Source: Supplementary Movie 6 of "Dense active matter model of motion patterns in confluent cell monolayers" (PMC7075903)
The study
The authors compare theory and computer simulations of dense cell sheets with time-lapse films of spontaneously immortalised human corneal epithelial cells (HCE-S), grown to confluence on tissue culture plastic without any wound or drug treatment.

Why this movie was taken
It is the motion analysis of one culture (experiment 7), whose phase-contrast film is a separate movie. No cells are visible here. Each arrow is a local velocity measured by particle image velocimetry (PIV) between phase-contrast images; arrow length is proportional to velocity and colour shows its magnitude (no colour bar in the frames). The PIV grid is 54 × 40 points, about 16 µm apart, slightly less than one cell diameter. Extruded cells and nucleoli served as natural tracers. Single panel; axes in µm, field about 867 × 662 µm. Images were taken every 10 min over about 48 h; the printed clock runs from 4.97 to 47.5 h.

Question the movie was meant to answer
How are the speed and direction of motion distributed across a confluent sheet, and how do they change over time?

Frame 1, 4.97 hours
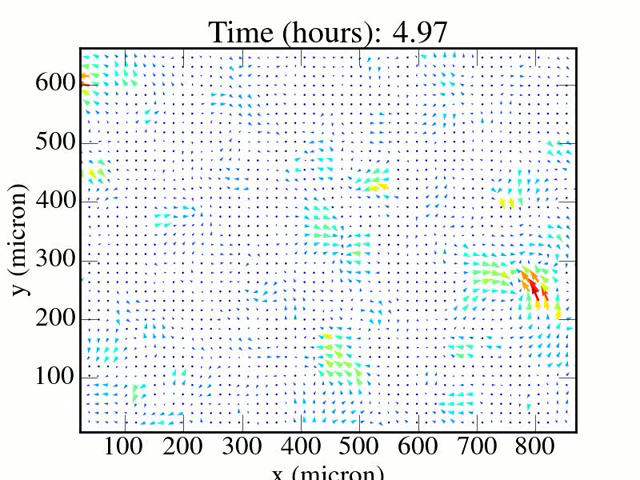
The system is a confluent sheet of human corneal epithelial cells, with no wound or free edge in view to bias their migration. In epithelia generally, each cell pulls on the substrate with actin-driven protrusions and actomyosin contraction, along a polarity that drifts over time. Cadherin junctions and crowding tie it to its neighbours, so one cell's push strains the cells around it. In a dense sheet, cells rarely swap neighbours, and uncoordinated crawling can still add up to correlated, swirling motion. The movie probes how large, fast and long-lived those motions are.

At about 5 h the sheet is mostly quiet, with motion concentrated in local patches. Most sites have near-zero velocity, while scattered groups roughly 50–100 µm across, a few cell diameters, move together. The groups share no common heading, as expected without a guiding cue. In the most active region, one group moves toward another that is moving faster and obliquely against it, so cells there are probably being squeezed or sheared past each other; a local extrusion or division could also contribute. The smallest fast spots, only two or three grid points wide, are less certain, since a loose extruded cell drifting above the sheet could produce them.

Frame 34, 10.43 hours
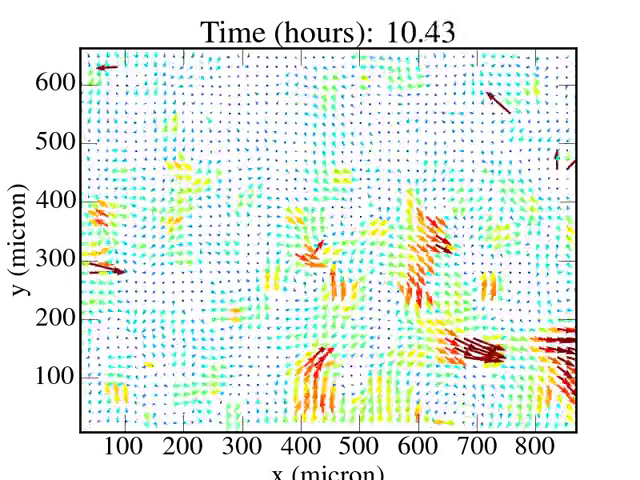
The sheet becomes more mobile, and its cells move together over longer distances. Most sites now have measurable velocity where many were near zero, and fast groups are more numerous. This happens in bursts: groups appear, fade or turn within about an hour. Near the lower right flank, cells move obliquely, then up, then down over successive hours, so no stable stream forms. By about 9.6 h, neighbouring groups in the lower half link into a curved band over 200 µm long, which has broken up by 10.4 h into separate groups, with the fastest heading right.

Probably, cell polarities drift and sometimes align by chance, while junctions and crowding spread the resulting strain to neighbours, producing large temporary motions without signalling or a guiding cue. The sheet-wide rise is unexplained: recovery after handling, or stronger traction, could cause it. Lone very long arrows among slow neighbours are more likely tracking errors or loose cells.

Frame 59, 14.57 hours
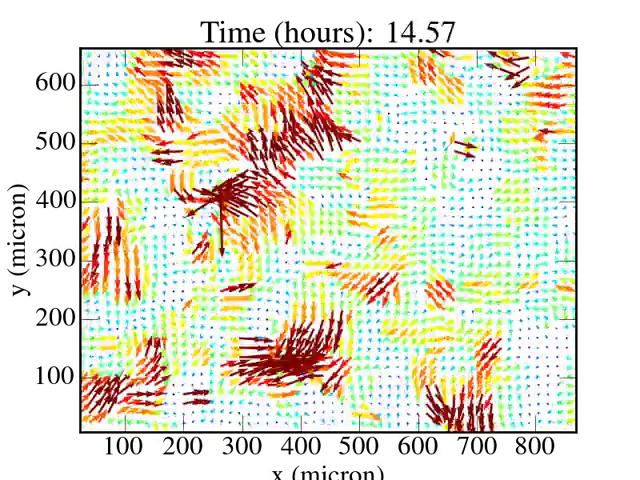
The sheet is now moving in its largest coordinated bursts so far, and still without a lasting heading. At the lower left, cells move together for about two hours, first rightward and obliquely down, then straight down from 13.1 to 13.6 h. They are slow by 13.9 h, so some groups outlast the one-hour limit I gave earlier. From 14.2 to 14.6 h a new stream over 200 µm long speeds up through the upper left half, heading up and leftward. Such rapid onset probably reflects partial polarity alignment spreading through junctions and crowding.

The flow also converges at 14.6 h, at the lower end of that stream and strongly in the lower centre, where cells approach from several sides. In the lower centre the companion phase-contrast film shows why: during this same interval a dark pit a few tens of micrometres across opens, with a bright rounding cell at its edge. Cells are probably being extruded there, while neighbours are pulled in or crawl in to close the site; around other extruding cells, neighbours do both, with actomyosin cables and lamellipodia (PMC7810754). Overlapping long arrows exaggerate the crowding, and rounding cells themselves can add inward arrows.

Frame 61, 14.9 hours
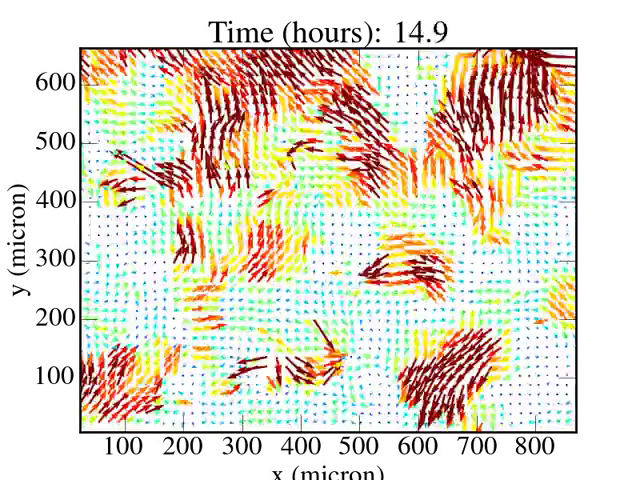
The sheet's motion comes in pulses that can keep their direction. In the upper left, the stream shrinks to a narrower upward-moving group at 14.7 h, then by 14.9 h broadens to over 300 µm, still heading up and leftward. The lower-left cells keep moving up and rightward throughout. Polarity or stored strain probably outlasts each speed burst. Stage drift would not leave still patches or send the lower-right cells obliquely downward as the upper cells rise, so cells between may be stretched.

Both convergences I noted at 14.6 h are gone ten minutes later, so the inward pull around the extruding cells was brief, although the pit is still open in the companion phase-contrast film. A new convergence appears at the upper right corner at 14.7 h and persists to 14.9 h. There the companion film shows a thin strand bend into a bright arc at the field edge, and cells up to about 200 µm below it speed up from roughly 14 to 24 µm/h, moving almost straight toward it. Part of the sheet is probably contracting or peeling up at that edge and pulling its neighbours, though crawling together could add to the motion.

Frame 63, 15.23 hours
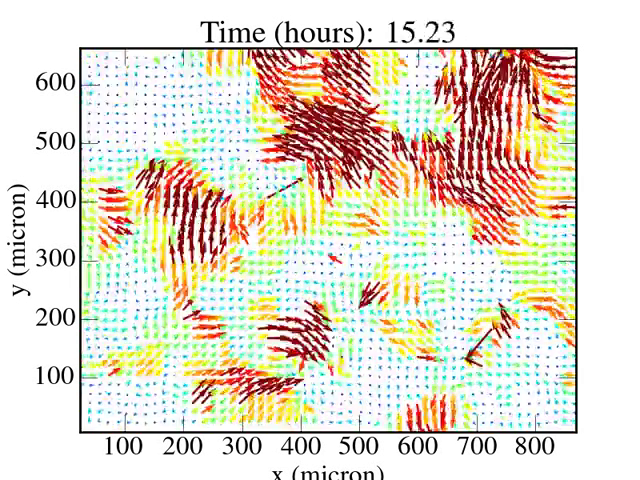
The sheet keeps its two upper streams running, but which cells carry them changes. In the upper left, cells almost stop by 15.2 h, while cells behind them, nearer the upper centre, still move fast up and leftward at over 20 µm/h. The moving cells now head into nearly still neighbours and should compress them, so resistance from cells ahead may be braking the stream, though fading traction could also do so. Toward the upper right, fast motion spreads backward by roughly 100 µm in 20 min, as if cells follow those leaving ahead of them.

Cells just below the top right edge still move straight up toward the site where the companion phase-contrast film now shows a bright, bunched mass, so local contraction probably keeps pulling them. The newly recruited cells farther back head up and leftward instead, which fits locally shared polarity better. The lower-right burst fades between 15.1 and 15.2 h, so any stretching between it and the upper cells was brief. In the lower centre, another convergence appears at 15.1 h, just as the cells at the earlier pit round up and lift out in the companion film; by 15.2 h it has opened into flow to the right and upward.

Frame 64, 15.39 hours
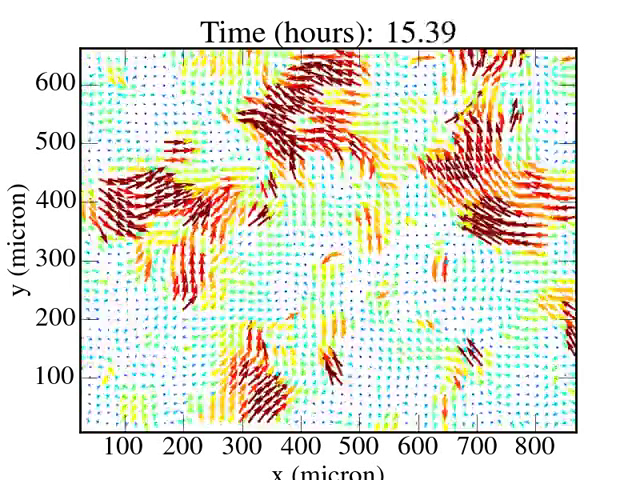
The sheet shifts the balance of motion between neighbouring groups more than it moves any one group along. In the upper-centre stream, cells at the lower rear slow from about 26 to 16 µm/h, while those toward the left front quicken only slightly, from about 10 to 13 µm/h. At such speeds a cell crawls just 2–4 µm in ten minutes, so the change reflects cells altering speed almost in place. Traction could fade behind while strain or aligned polarity sustains the front. The cells of the upper left, farther ahead, remain nearly still, so their resistance could still be braking the stream.

The right-hand stream slows near the top, while cells reaching to the right edge now move leftward into its base at about 20 µm/h, extending recruitment backward. On the left flank, the upward motion turns mainly rightward. With the upper stream going left above it, the tissue between is probably sheared, but the patchy motion does not close into a vortex. In the lower centre, the flow beside the extruded cells turns from rightward toward upward rather than dying.

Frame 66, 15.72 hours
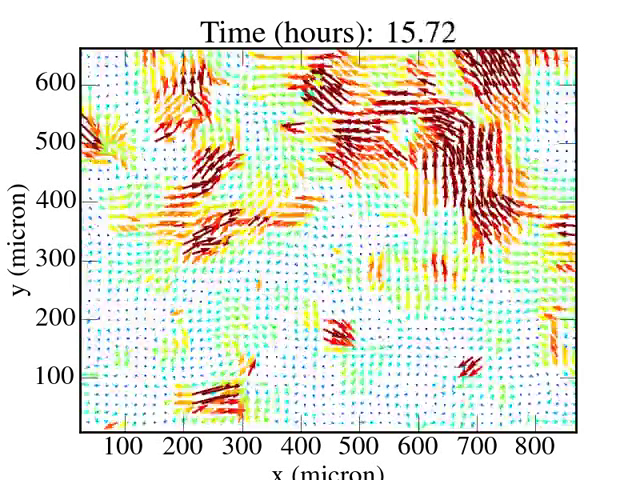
The sheet joins its two upper streams into one bent flow. Cells that were slow between them now move leftward, so by 15.7 h fast motion runs some 400–500 µm, upward on the right and then left across the upper centre. Cells advance only a short way in 20 min, so most of those on either side of the bend are probably different cells, not one group turning. Junctional pulling could draw cells toward neighbours moving away, with crowding deflecting them; gradual alignment of polarity could look the same.

The burst does not travel forward: the front cells slow and fast motion retreats roughly 80 µm, while cells at the lower rear, which had slowed, speed up again. Cells near the top right, which I called slowing, also speed up again as a broad upward-left group.

On the left flank, the broad rightward group breaks into smaller patches, several moving obliquely up and right, while a new upward group starts above them. The lower-centre upward burst persists to 15.6 h, then largely dies.

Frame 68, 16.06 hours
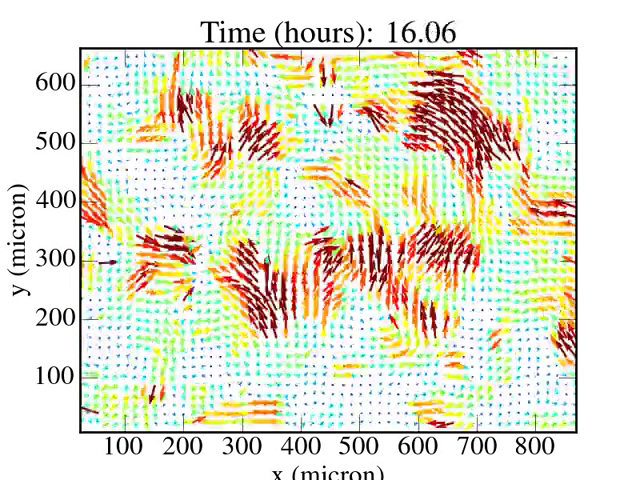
The sheet loses the bent upper flow and recruits cells farther back, through the middle of the field. By 15.9 h the flow has split into separate upward and up-left groups, so the joining I described was a brief overlap of bursts, not a durable stream. The top-right group slows too, but a large up-left burst forms just below it by 16.1 h.

Upward motion strengthens in the right centre at 15.9 h, and ten minutes later fast groups span about 400 µm of the middle, many moving abreast. Recruitment is therefore sideways as well as head-to-tail, which pulling by cells ahead alone would not readily explain; lateral junctional coupling or locally shared polarity probably contributes. Cells ahead move more slowly, so some compression is likely.

On the left flank, a broad rightward burst reaches about 20 µm/h at 15.9 h and runs head-on into cells moving up-left at similar speed. Its right-hand part also moves up-left, sliding past. Cells where the two meet are probably compressed, or are contracting or being extruded and drawing both sides in. By 16.1 h the rightward burst shrinks while the opposing group still moves up-left, so it simply outlasts the other; no reversal by recoil is needed.

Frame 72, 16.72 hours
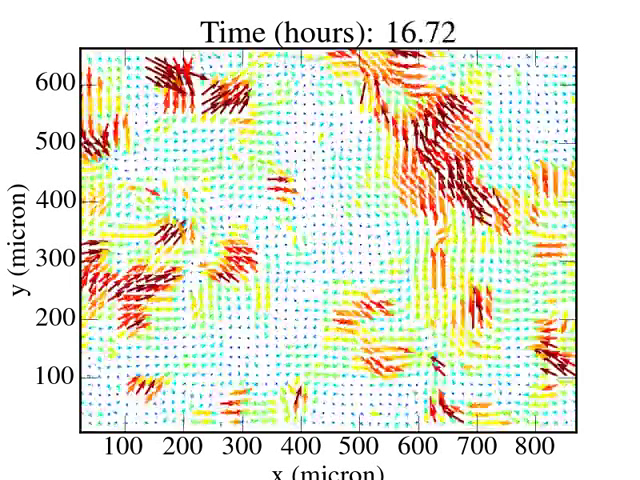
The sheet drops the broad band through its middle but keeps the up-left flow at the upper right. The band fades over about half an hour, leaving a small upward group that lasts to about 16.4 h. Its cells slow gradually while keeping their upward heading, so their alignment outlives their speed, as shared polarity or lateral coupling would allow.

At the upper right, cells have favoured an up-left heading for over an hour, while the fastest group keeps changing. By 16.4 h the flow bends leftward near the top; that branch fades, and by 16.7 h cells behind it form a stream nearly 400 µm long. Many of these cells were already drifting up and left at 16.6 h before they sped up, so direction probably outlasts speed, through shared polarity or sustained pulling by cells ahead.

On the left, cells moving right and up-right approach a group moving up-left from 16.6 to 16.7 h. The slow cells between them are probably compressed, though local contraction could instead draw both sides inward.

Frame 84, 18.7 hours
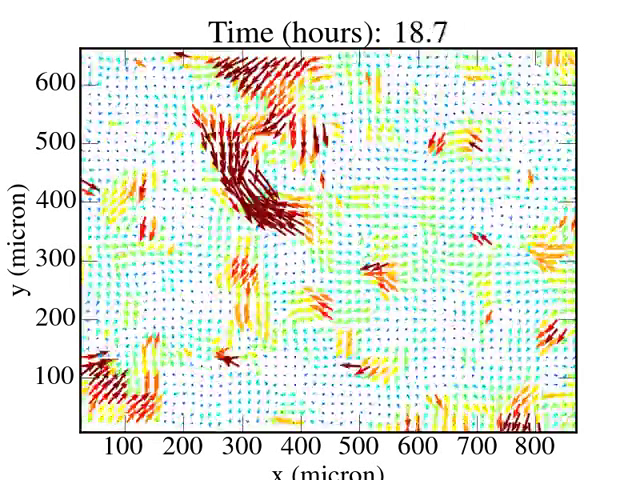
The sheet loses its long upper-right stream, slows moderately, then starts new bursts nearer the centre and upper left. Mean speed falls by only about a fifth from its peak near 15 h, so this is a lull, not arrest. The stream is in pieces by 17.05 h. Up-left and leftward patches survive on the right to about 17.7 h, so the shared heading there outlasted the stream but did not last. By 18.0 h two broad groups move left through the centre, and they fade over about 20 min.

From 18.4 h cells near the top of the upper left move down-left and those below them mainly downward. By 18.7 h the lower group runs straight down at about 20 µm/h, bending down-right, and meets cells moving up-left from the other side. Together they draw a curve some 250 µm long, but it is two opposed flows, not one stream. Cells where they meet, beside a clump of extruded cells in the companion phase-contrast film, are probably compressed, though local contraction could draw both groups in.

Cells could not crawl that far in the time, so different cells are taking over the motion. The left-flank convergence at 16.7 h was gone by 17.05 h, so any compression I inferred there was brief.

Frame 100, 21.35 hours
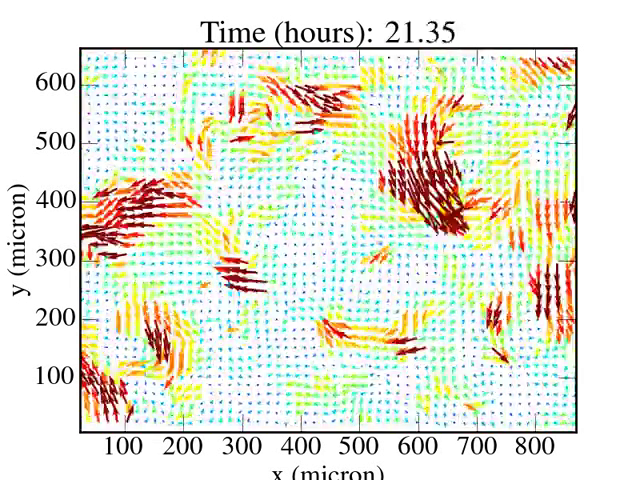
The sheet goes through another cycle of burst, lull and burst, and different regions take over the motion. In the upper left, downward motion continues to about 19.0 h and is gone by 19.2 h. From 19.5 h cells there move downward again, and at 20.0 h a group over 200 µm long heads down and rightward at about 20 µm/h beside cells moving left. The same heading returns after a half-hour pause, so polarity or a standing strain may have persisted while the cells were slow. The burst has died by 20.5 h, and at 20.9 h a smaller group nearby moves right.

By 21.35 h the sheet has several separate bursts: leftward on the left flank, mainly downward in the upper right, and downward near the right edge. The upper-right burst is also one of the sharper convergences so far, and rounded cells increase at that spot in the companion phase-contrast film, so contraction or extrusion there probably contributes. Cells in the broad centre between the bursts stay slow, so no continuous flow links them. Cells probably align locally, while friction with the substrate limits how far junctional forces carry; weak strain across the centre would not show here.

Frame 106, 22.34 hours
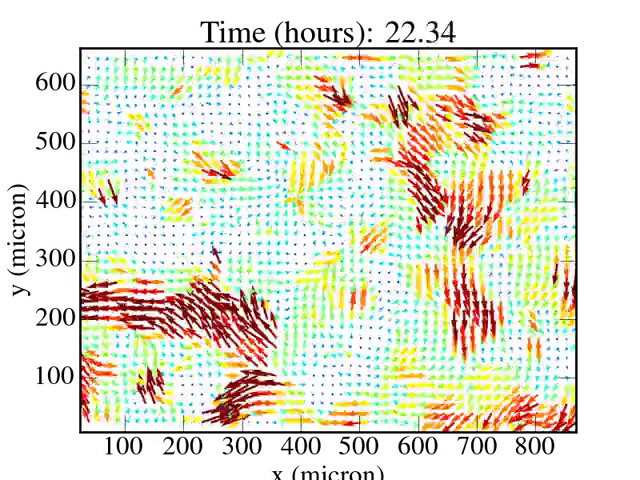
The sheet organises two long streams on opposite sides of a slow centre, and on each side heading lasts longer than speed. On the left, leftward motion nearly dies by 21.85 h. By 22.0 h separate groups move left or up-left, and ten minutes later a stream over 300 µm long fills the gaps between them and still runs at 22.3 h. Such rapid filling suggests cells were already aligned or under strain, and that junctions and crowding helped synchronise them.

On the right, fast groups break up and shift, but cells favour downward motion for about an hour. By 22.3 h these groups form a broken chain about 400 µm long. Coordination thus extends well beyond the local bursts at 21.35 h, so substrate friction sets no fixed short limit, as I had implied.

At 22.3 h a new group below the left stream heads left and down-left, while the stream's rear goes up-left. Cells between are probably being stretched, though strain there could be brief.

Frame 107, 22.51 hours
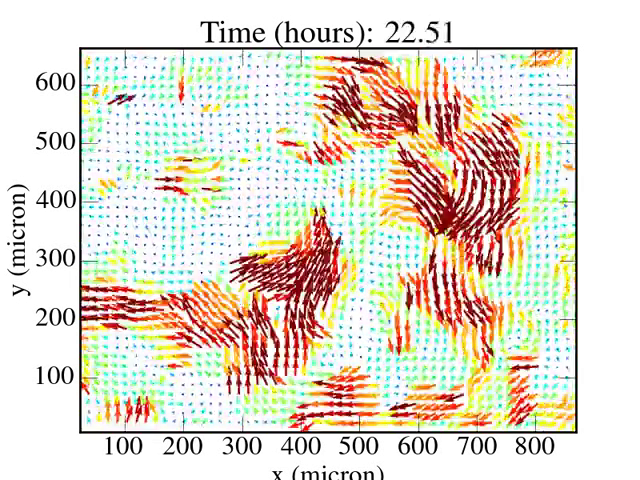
The sheet recruits new cells at the rear of its left stream and joins the right-hand bursts into a broader, nearly continuous flow. On the left, cells still move left at the front, but those in the middle slow while cells behind them now move straight up. Beyond these, slow cells near the centre suddenly move fast up and rightward across roughly 150 µm, then narrow into an upward tip. The stream's rear thus splits into diverging flows, probably stretching or shearing cells between them. The down-left group below has gone, so the stretching I placed there at 22.3 h was brief at most.

On the right, the heading persists as recruitment fills gaps and widens the downward flow. Two arms converge close to where flow also narrowed ten minutes earlier, with slower downward motion beyond, so local compression is likely. Shared polarity and crowding could sustain this; contraction at the meeting point could also draw cells in.

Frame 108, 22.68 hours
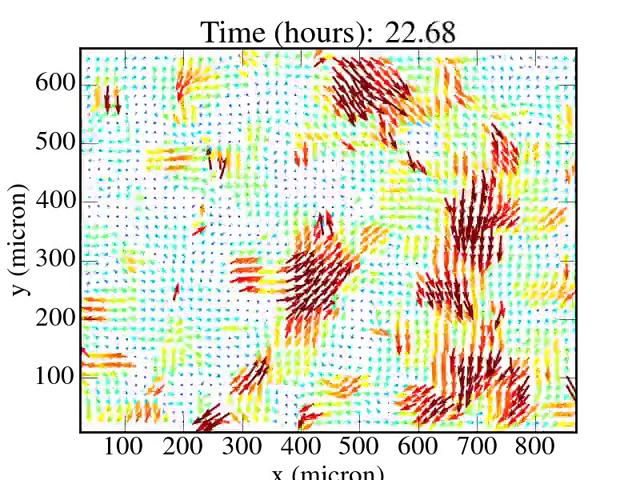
The sheet loses its left stream within ten minutes, while the right-hand flow narrows and its downward motion reaches farther. On the left, leftward motion survives only as weak patches near the edge, and the cells behind it that were moving straight up have mostly slowed. The up-right group near the centre shrinks to roughly 100–150 µm but keeps its heading, so it does not depend on the stream. Any stretching between them was probably brief.

On the right, the two converging arms disappear: cells in the left arm slow to weak rightward motion, and cells around the meeting point now move down together. The companion phase-contrast film shows an already bright, stretched cell beside that point retract into a rounded body by now, so a brief contraction could have helped draw the arms in, but no fixed site keeps pulling. Downward motion now forms an uneven chain about 400 µm long, with a new fast group near the bottom. Release of compression may have helped push cells ahead, but cells in that path were already drifting downward, so persistent shared polarity could explain it equally well.

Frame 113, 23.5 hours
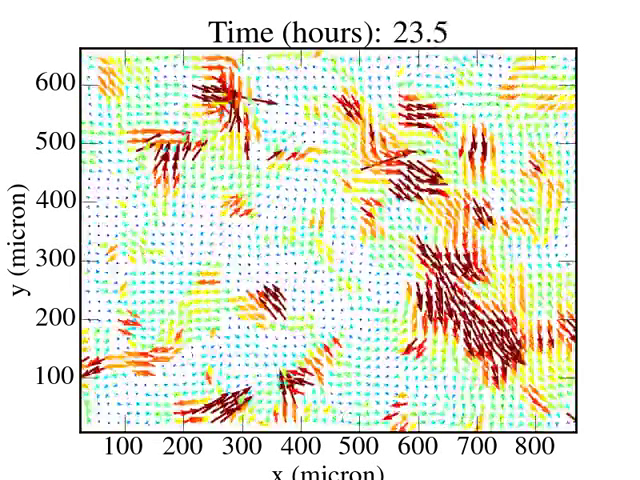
The sheet keeps its downward motion on the right but turns it obliquely, as cells on the stream's inner side join. The chain runs down and bends down-left near the bottom until about 23.0 h. By 23.2 h cells to its left move down and rightward into it. Ten minutes later the flow is about 200 µm wide, and by 23.5 h it is an oblique down-right stream some 300 µm long. A downward component has now lasted about two hours, suggesting shared polarity that turns gradually; side-on pushing through crowding and junctions could also deflect it. Cells below have slowed, so some compression at the front is likely.

In the upper centre, fast motion shifts down and then rightward between groups, nearly lining up with this stream, though slower cells interrupt the link. The central up-right group had largely faded by 22.84 h, so I overstated its independence from the left stream. A small upper-left patch with clashing headings at 23.5 h coincides, in the companion phase-contrast film, with a bright, retracting cell beside already rounded ones, so it is probably an extrusion drawing in its neighbours.

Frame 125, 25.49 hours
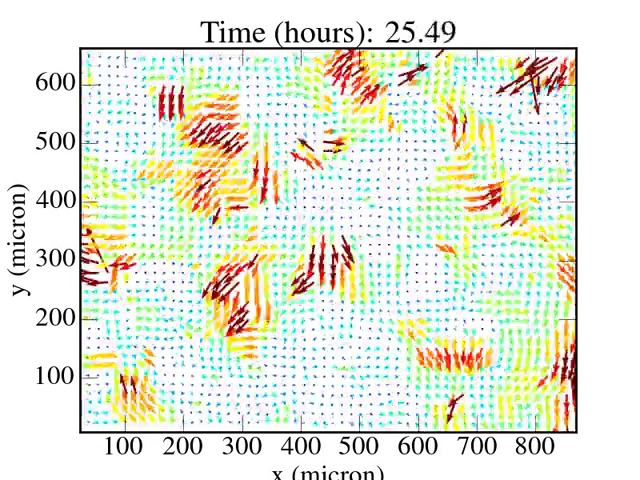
The sheet sustains its right-hand flow for over an hour more, then lets it collapse. Cells ahead of the oblique stream start moving down by 23.8 h, so the front compression I inferred was brief. By 24.2 h an uneven chain reaches the right and lower field edges, so its full length is unknown. Cells toward the right centre stay fast until 24.8 h in roughly the same region, suggesting that many of the same cells keep moving rather than passing on a burst. Their heading turns more rightward, while cells beyond turn down near the edge.

A downward component there has lasted nearly four hours, favouring persistent shared polarity maintained by mechanical coupling. By 25.2 h the flow narrows and its lower end turns down-left; by 25.5 h only patches remain. Lost alignment, crowding beyond view or weaker traction could end it. Meanwhile, separate groups in the left and centre speed up, many obliquely downward; quieter cells between them leave any mechanical link to the old stream unproven.

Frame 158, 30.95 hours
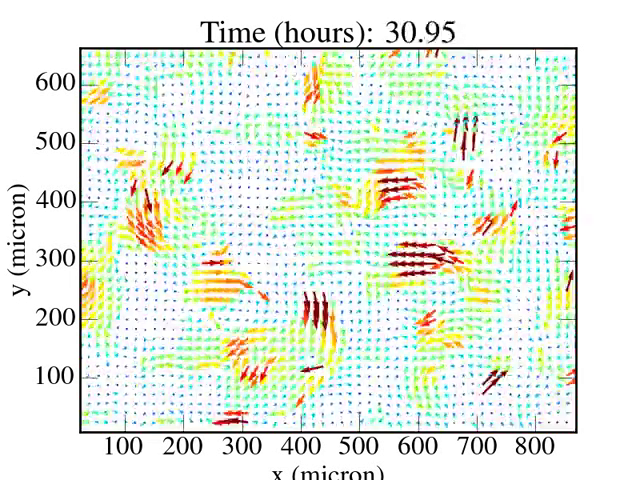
The sheet keeps shifting its motion between regions, and by 30.1 h it is quieter, with mostly small, scattered bursts. The oblique groups in the left and centre give way by 26.5 h to leftward flow in an uneven chain roughly 400 µm long, which has broken up by 27.3 h.

The strongest convergence comes at 28.1 h in the upper left, where cells move in from several sides over some 200–300 µm. In the companion phase-contrast film, separate bright, rounded cells there are drawn into one clump within ten minutes, and more bright area appears. Strong local contraction with extrusion therefore fits better than a tracking error, though moving clumps add to the arrows. The pattern weakens by 28.5 h.

On the right, the old downward heading does not return as a long stream. Cells toward the right centre move left for nearly two hours, from 27.8 to 29.6 h, at first in a flow over 300 µm long, so local polarity or pulling can hold this long here too. At 30.1 h some of them turn down and down-left, feeding a smaller left and up-left group, and leftward motion returns by 31 h. In other epithelia, crowding from division slows motion; this could also be another lull.

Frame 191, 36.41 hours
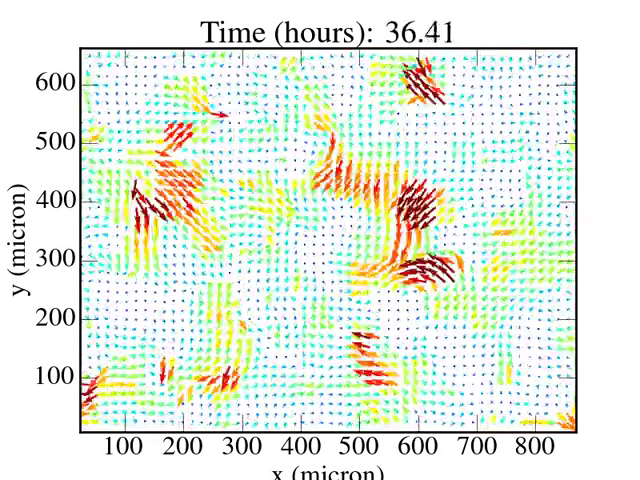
The sheet stays at a lower but steady level of activity and still builds coordinated flow, so the quieter spell I noted near 30 h was neither a passing dip nor an arrest by crowding. At 33.8 h most cells in the centre are nearly still, while faster groups lie mainly on the left flank and toward the upper right, so the whole sheet is no slower than in the hours around it. At 34.6 h an upper-centre group moves right and bends slightly downward. By 35.3 h cells nearby move up and right, and at 35.4 h rightward, while a group farther down moves down and right; the two spread apart and probably stretch the slow cells between them.

By 36.4 h an uneven chain over 300 µm long runs mainly down and down-left from the upper centre, having built up within about 20 min. Its lower end meets cells moving left and up-left, and the merged flow continues left more slowly. Cells at this junction are probably compressed and deflected. Shared polarity could build the chain, with junctions and crowding bending it, though contraction at the junction could also draw cells in.

